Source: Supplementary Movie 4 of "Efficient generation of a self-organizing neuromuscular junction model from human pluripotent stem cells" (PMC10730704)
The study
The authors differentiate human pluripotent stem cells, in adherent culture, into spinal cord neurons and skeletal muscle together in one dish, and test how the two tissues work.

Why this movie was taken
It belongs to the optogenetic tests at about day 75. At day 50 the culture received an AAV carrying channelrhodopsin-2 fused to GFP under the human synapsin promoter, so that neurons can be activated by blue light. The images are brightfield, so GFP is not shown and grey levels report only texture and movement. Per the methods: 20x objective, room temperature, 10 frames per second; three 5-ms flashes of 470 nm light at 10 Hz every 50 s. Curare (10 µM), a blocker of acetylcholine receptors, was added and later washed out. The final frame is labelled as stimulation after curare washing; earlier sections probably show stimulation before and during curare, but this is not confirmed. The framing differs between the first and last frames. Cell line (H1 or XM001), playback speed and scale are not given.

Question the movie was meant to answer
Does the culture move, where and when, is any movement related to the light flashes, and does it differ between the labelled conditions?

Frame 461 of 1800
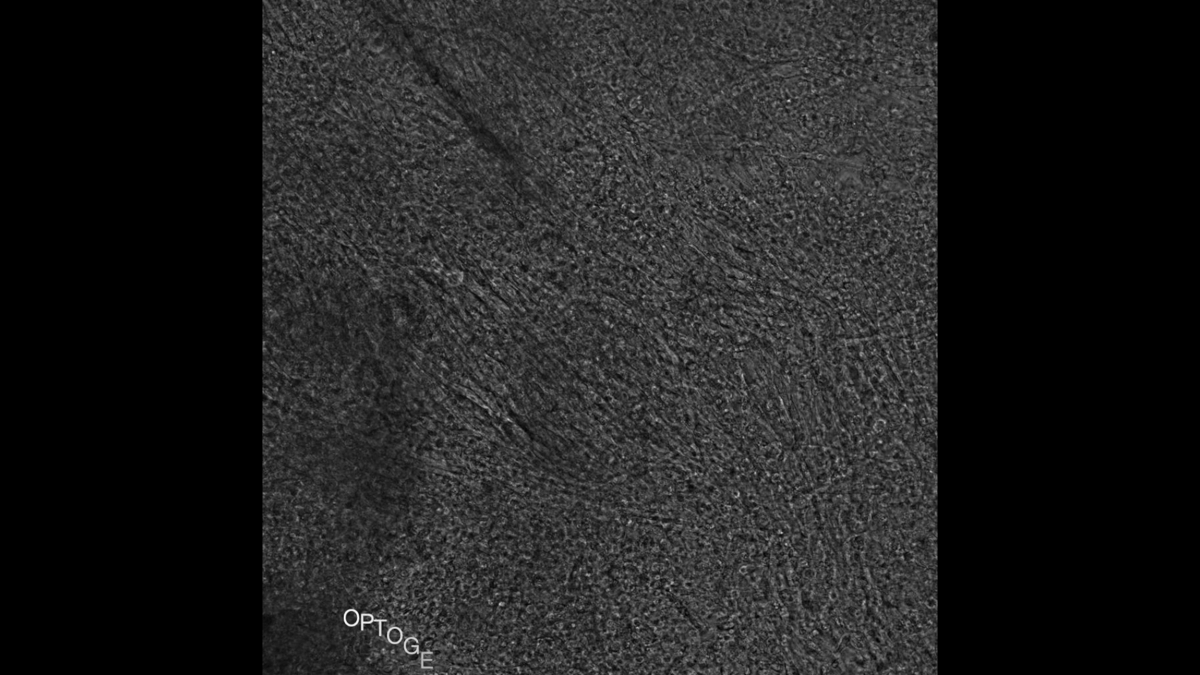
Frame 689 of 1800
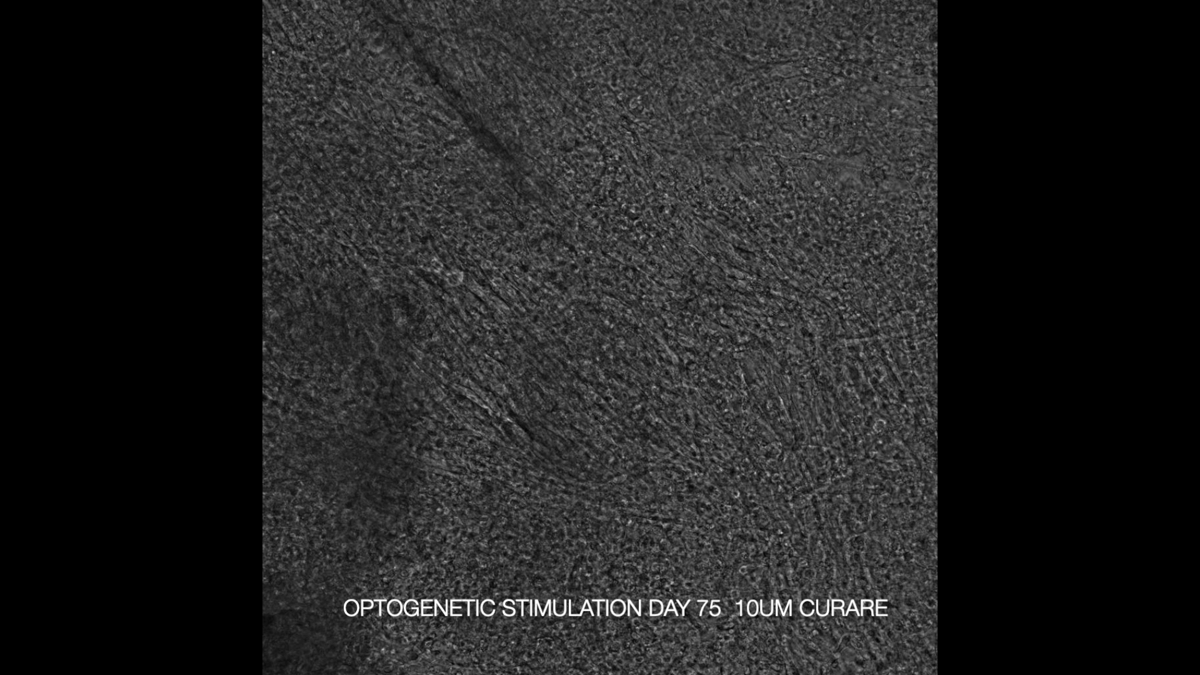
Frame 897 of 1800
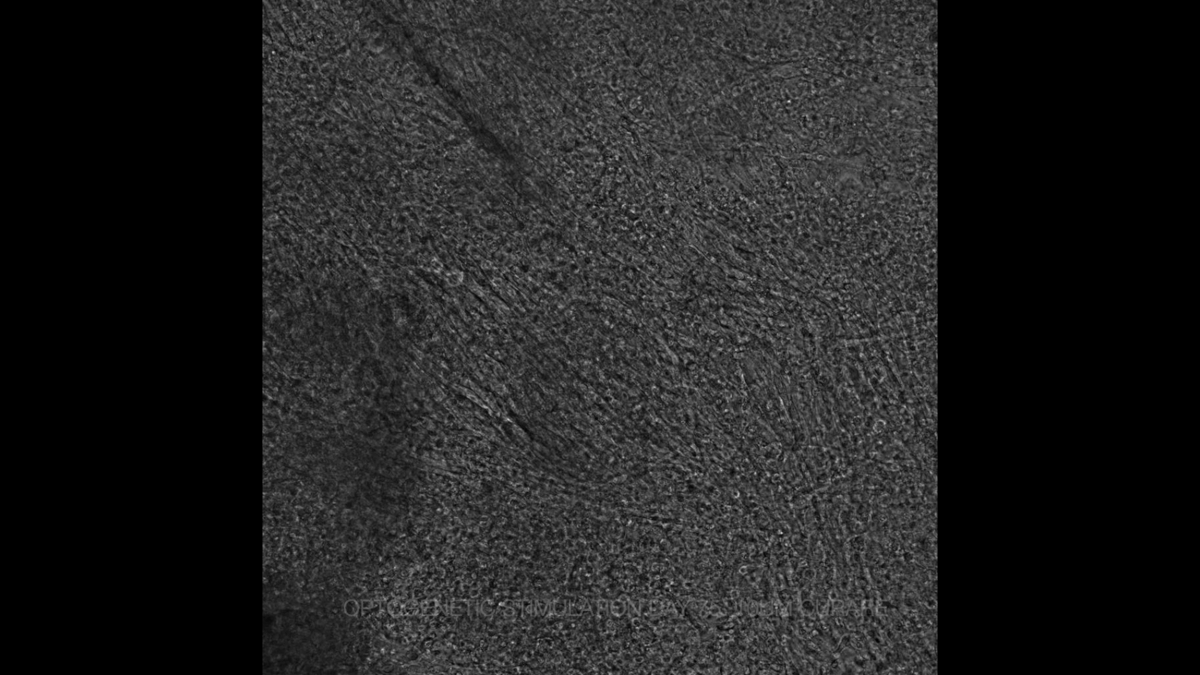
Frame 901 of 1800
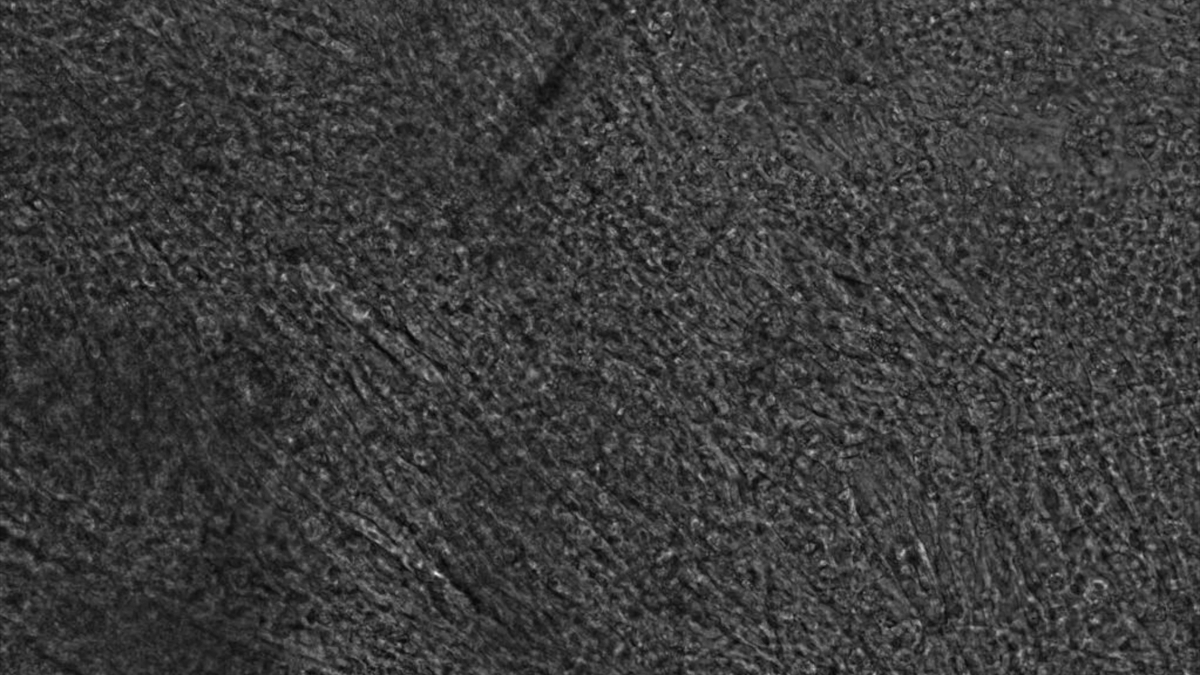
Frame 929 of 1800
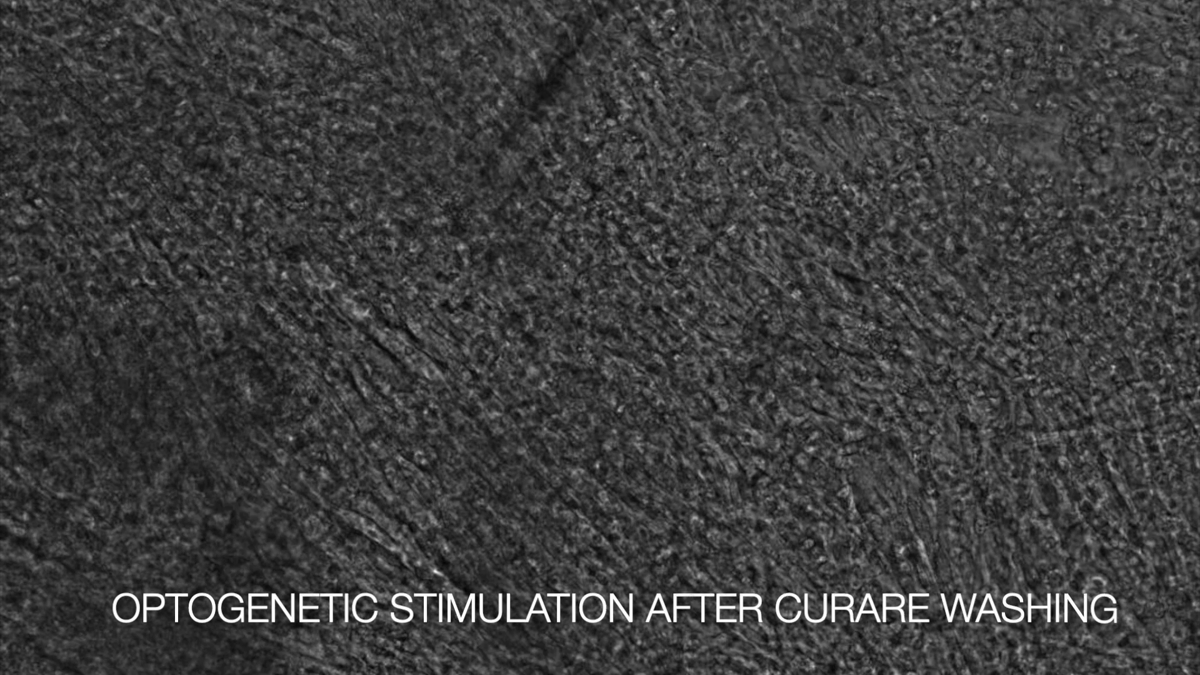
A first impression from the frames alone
A few central fibres still jerk at every cycle in 10 µM curare. Seen: the whole-field twitch falls to roughly a tenth. One small central group keeps jerking about every 25 frames, without weakening or growing across the curare section. Known: curare competes with acetylcholine at the muscle receptor, so an even block should weaken fibres in a graded way. Inference: these fibres may have a high safety margin (many receptors or strong release), immature receptors that are less sensitive to curare, direct excitation through misplaced channelrhodopsin, or electrical coupling. A steady residue confined to one place is more informative than a uniform partial block. It also suggests the light drive was still arriving.

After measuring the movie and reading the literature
A few muscle fibres outlast the curare block
In one human nerve-muscle culture treated with curare to stop nerve signals reaching muscle, a small central spot still twitched at 17 of 17 cycles of the stimulus rhythm, although the paper's graph shows no twitches under curare.

In one field of one culture, curare stops most muscle movement but not all. At 17 of 17 complete cycles a small central spot still jerks well above its between-twitch motion, and it is the strongest mover in the field at 16 of 17. Average movement falls from 0.82 to 0.14 pixel, about one sixth, less of a fall than the first reader judged.

What would show the cause was not done: no dose series, second receptor blocker, tetrodotoxin, no-light control in curare, or staining. The cause is untested, and no other movie combines light with curare.

The movement itself is secure. It keeps the drug-free period and onset phase, and the first cycle is empty in both sections, matching a first stimulus at one second in the drug-free panel of Fig. 4f. Wrong-period folding, injected shifts, a second tracking method, brightness and duplicate-frame checks all support it. The flashes are not visible, so the link to light is indirect.

The block is uneven. A scaled-down copy of the drug-free pattern explains only 38% of the curare pattern, and the mismatch is greatest at the spot. Its twitch is even, 0.48-0.52 pixel at matched sampling phase. The first reader took steadiness as a sign of something unusual. I disagree in part: a fibre fires or does not, so a patchy partial block should leave a few full, steady twitches (established knowledge, then inference).

Several results limit the claim. Bands to the right also move at 17 of 17 cycles, probably by passive pull, but a second weak site is possible. The spot's direction of motion changes under curare, so its retained 67% does not measure fibre strength; after washing it is unremarkable. It does not start before its neighbours, which gives no support to a special route, though timing is coarse. Movie 2 is still in both of its curare clips, without light, and Fig. 3e is nearly flat in curare.

The paper reports block. Fig. 4f shows no twitches in curare, and I found no mention of residual fibres in the text, reviewer file or Supplementary Information read. Its curare light lines are offset by about a quarter second from the drug-free panel, so the plot may not be this same recording; Methods give 50 s between stimuli, the figure one second.

Nearest known is PMC11815696, where light-driven human tissue stays below 12% of its force in tubocurarine. New here is only the place and constancy of the residue in one field.

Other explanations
1. Direct or non-cholinergic drive (misplaced channelrhodopsin, electrical coupling, other transmitter): about 10%. For: local, 17 of 17. Against: synapsin promoter; onset not measurably earlier than neighbours (0.21 of peak at phase 24 vs 0.24-0.31). One movie frame cannot resolve synaptic delay, so this is weak evidence.
2. Low or uneven drug at filming: about 15%, a form of the leading account. For: brightness climbs 58.3 to 59.7, so bath or focus was settling. Against: no amplitude trend over 17 events.
3. Self-pacing fibre: about 3%. Against: same period and onset phase as drug-free, and empty cycle 0 in both.
4. Artefact (brightness, jitter, keyframes, looping): about 2%. Against: checks.
5. Immature, less curare-sensitive receptors: a sub-case of the leading account, untested.
6. More than one surviving site: open within the leading account, because the right-hand band also passes 17 of 17.

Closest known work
Nearest: PMC11815696 (opened). Human iPSC motor neuron-muscle tissues; blue-light-evoked force stays depressed, below 12%, under tubocurarine. Same: strong, not shown to be total, block of light-driven contraction. Different: whole-tissue force in 3D. Left as new: where the residue sits and that it is constant from cycle to cycle, in one field.
PMC8346474 (opened): organoids; 12.5 µM tubocurarine quickly abolishes spontaneous contractions. Different: no light in that test; reported complete.
PMC6516829 (opened): 3D co-culture; 25 µM d-tubocurarine leaves no contraction and significantly decreases calcium activity after glutamate. Different: chemical drive, higher dose.
PMC8282350 (opened): tubocurarine proposed, not tested.
PMC8442926, PMC7599749, PMC4672046: search hits only, not opened.

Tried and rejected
Uniform weakening of the drug-free pattern: rejected, explains 38%. Alternating strong-weak twitches: a product of keeping every third frame. Fatigue or growing block: no trend. Earlier onset at the hot spot: not seen. High ratio patch at upper right: near-zero drug-free denominator. Motion confined to the hot spot alone: rejected, bands to the right also move at 17 of 17. Block cross-correlation failed on a library argument, replaced by Lucas-Kanade. SMA light movie: no component at 10 or 25 frames, only 30. One paper id was not in the collection.

